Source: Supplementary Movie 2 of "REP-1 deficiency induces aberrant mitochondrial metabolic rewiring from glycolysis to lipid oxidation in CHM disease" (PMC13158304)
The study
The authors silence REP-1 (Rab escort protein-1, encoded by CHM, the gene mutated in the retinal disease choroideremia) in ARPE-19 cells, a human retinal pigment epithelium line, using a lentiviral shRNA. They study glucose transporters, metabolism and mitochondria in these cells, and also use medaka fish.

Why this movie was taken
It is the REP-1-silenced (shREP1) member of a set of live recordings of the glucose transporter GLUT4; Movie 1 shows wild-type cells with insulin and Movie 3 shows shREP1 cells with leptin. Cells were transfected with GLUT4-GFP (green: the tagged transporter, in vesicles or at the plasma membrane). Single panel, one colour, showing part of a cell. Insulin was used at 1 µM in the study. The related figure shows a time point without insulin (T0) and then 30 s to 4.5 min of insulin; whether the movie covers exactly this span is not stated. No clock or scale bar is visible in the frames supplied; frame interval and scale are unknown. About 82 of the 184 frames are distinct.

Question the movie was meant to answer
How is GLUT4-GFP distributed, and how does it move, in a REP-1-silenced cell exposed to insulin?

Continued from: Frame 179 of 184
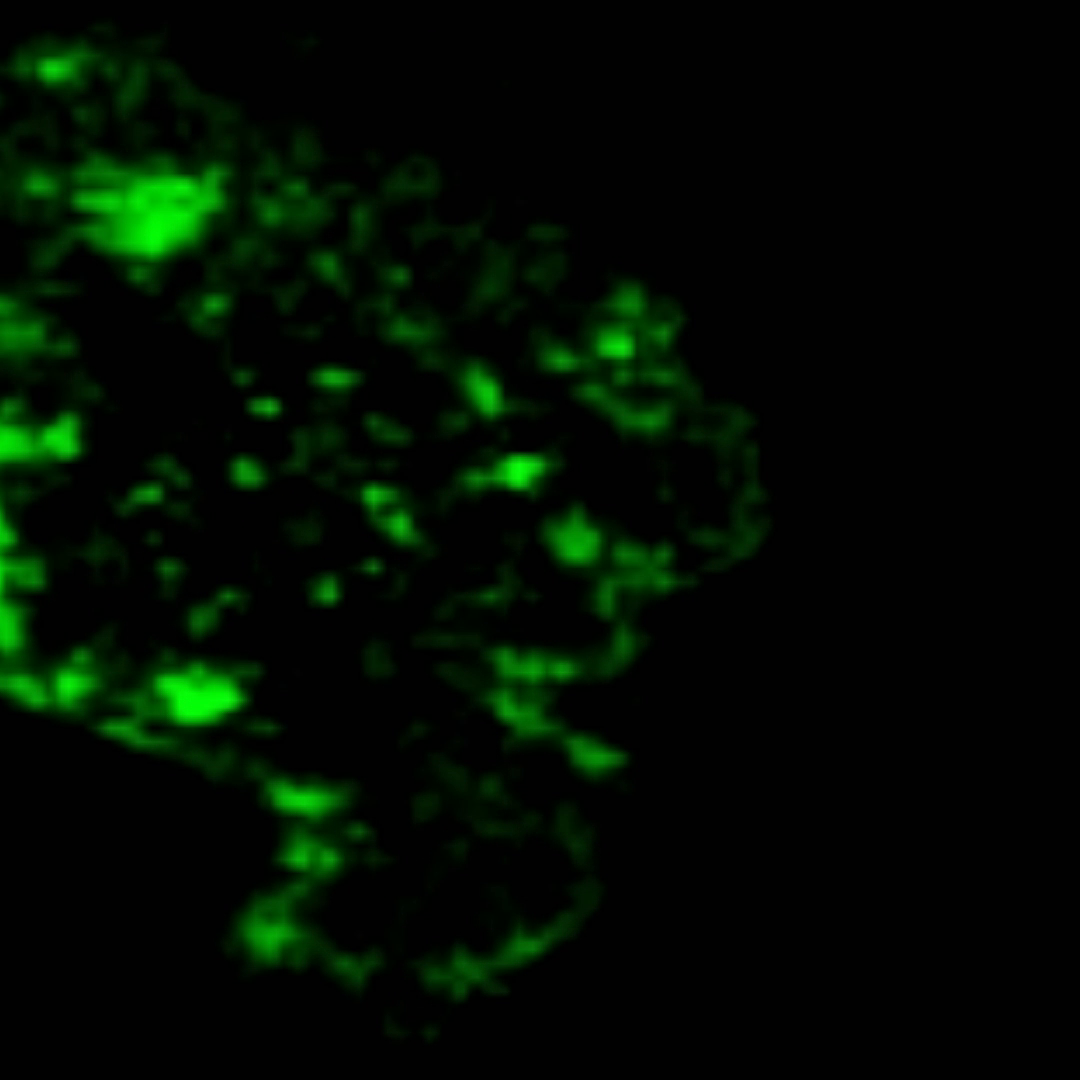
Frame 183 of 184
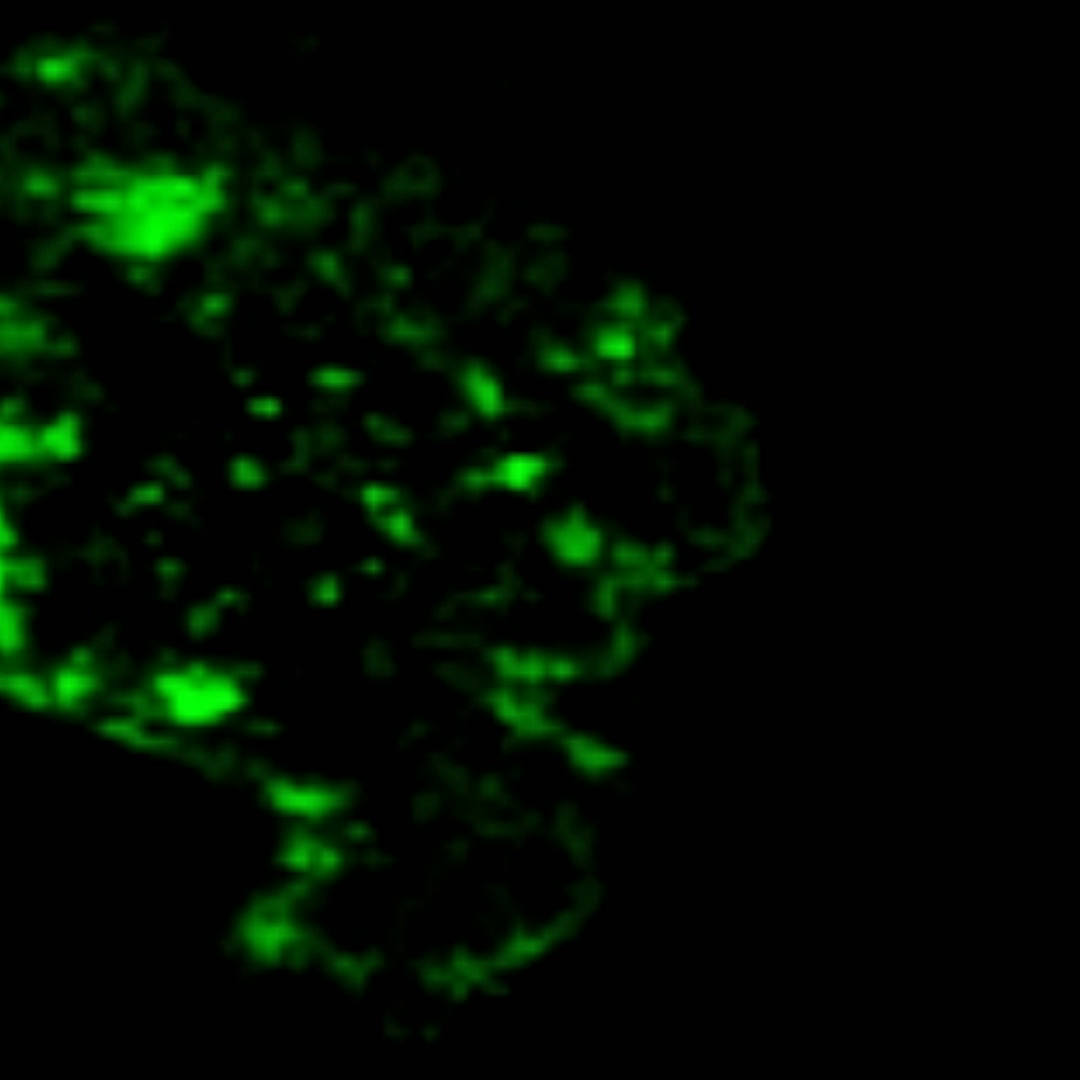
GLUT4 shows no visible redistribution here: every compartment, from the central puncta to the faint rim arcs, keeps the same shape and brightness. Since many of the movie's frames are repeats, and these membranes remodelled at almost every earlier step, this is a held image rather than a halt in trafficking.

The recording therefore ends with GLUT4 still mainly in internal compartments, the large bodies brighter than at the start and the outer and lower lobes thinly outlined. Across the movie, the REP-1-silenced cell kept reshaping its GLUT4 membranes locally, so enough trafficking machinery remains for that, perhaps helped by REP-2. The edge as a whole gained only about a tenth in label while the interior gained nearly a third; the lower lobe's near corner, now a bright cluster, is the one marked peripheral gain. That would fit impaired Rab-dependent docking or fusion, but also a weak insulin response in this cell, fast endocytosis balancing delivery, overexpressed transporter stuck in bulky compartments, or a slow focus change favouring the interior. Matched wild-type cells and the timing of insulin addition are needed to separate these.

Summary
GLUT4 cycles between internal compartments and the plasma membrane. In muscle and fat, insulin signals through Akt and AS160 to activate Rabs that promote vesicle docking and fusion; REP-1 helps give Rabs their membrane-anchoring lipid tails, and in other cells knocking it down raises unprenylated Rabs more than knocking down REP-2 does (PMC3864799). No clock is visible, so times are frame numbers. The file holds only 28 different images, each repeated for several frames.

At frame 1, this REP-1-silenced cell holds GLUT4-GFP mainly in large bodies and scattered puncta, with broken arcs at the margin. Through the movie, compartments near the outer lobe elongate, bead and compact, while most central puncta reappear almost where they were. The internal compartments do not empty: interior label rises by roughly a quarter to a third, most of it in the bright bodies. The edge as a whole gains only about a tenth. The outer lobe's outline fluctuates, strongest around frames 113 and 146, and is on average about a quarter stronger in the second half, not much more than the cell's overall rise. The lower lobe's near corner is the clearest lasting peripheral gain: faint at frame 1, compact at frame 41, unsteady until frame 146, then a bright cluster from frame 153 to the end. Frames 179 to 184 are one held image.

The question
Partly answered. GLUT4-GFP is mostly internal, in large persistent bodies and small confined puncta, with thin, patchy labelling at the margin. Its movement is mainly local remodelling; I saw no sustained outward flow and no broad surface translocation. In the study's wild-type recording with insulin, label at the tracked cell borders rises by about two-thirds to four-fifths at its peak and then partly falls, while the cytoplasm beside one border does not brighten. The contrast agrees with weaker surface delivery after REP-1 silencing, but it is one recording of each kind, framed differently, with insulin timing and scale unknown. ARPE-19 cells can also secrete insulin themselves (PMC13287518), so the starting state may not be insulin-free. Fusion cannot be distinguished from vesicles beneath the membrane or from focus changes.

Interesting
1. GLUT4 accumulates at the lower lobe's near corner (about four times its frame 1 signal at frame 153 and in the last image). Vesicles could be arriving there but fusing poorly. The gain is fairly certain, its cause is not. TIRF imaging of GLUT4 carrying an extracellular HA tag and a pH-sensitive fluorophore would separate docking from fusion.

2. Internal bodies brighten while the edge barely does, and the largest alternates between compact, ragged and subdivided outlines. They may be packed vesicle clusters or enlarged endosomes that retain GLUT4 or take it up. The rise is clear, but a slow focus change could contribute, and overexpression could explain the bodies. Co-imaging EEA1, LAMP1 and syntaxin-6 markers, photobleaching, and endogenously tagged GLUT4 would test this.

3. Central puncta stay confined, and compartments near the outer lobe bead, extend and round up almost in place. In fat cells, GLUT4 is held static until insulin releases it by fusion with moving endosomes, a step that needs AS160 (PMC9010770); these puncta could be stuck before that release. Confidence is moderate for confinement, low for mechanism. Fast volumetric imaging before and after insulin, in wild-type, silenced and REP-1-rescued cells, would test it and exclude focal drift.

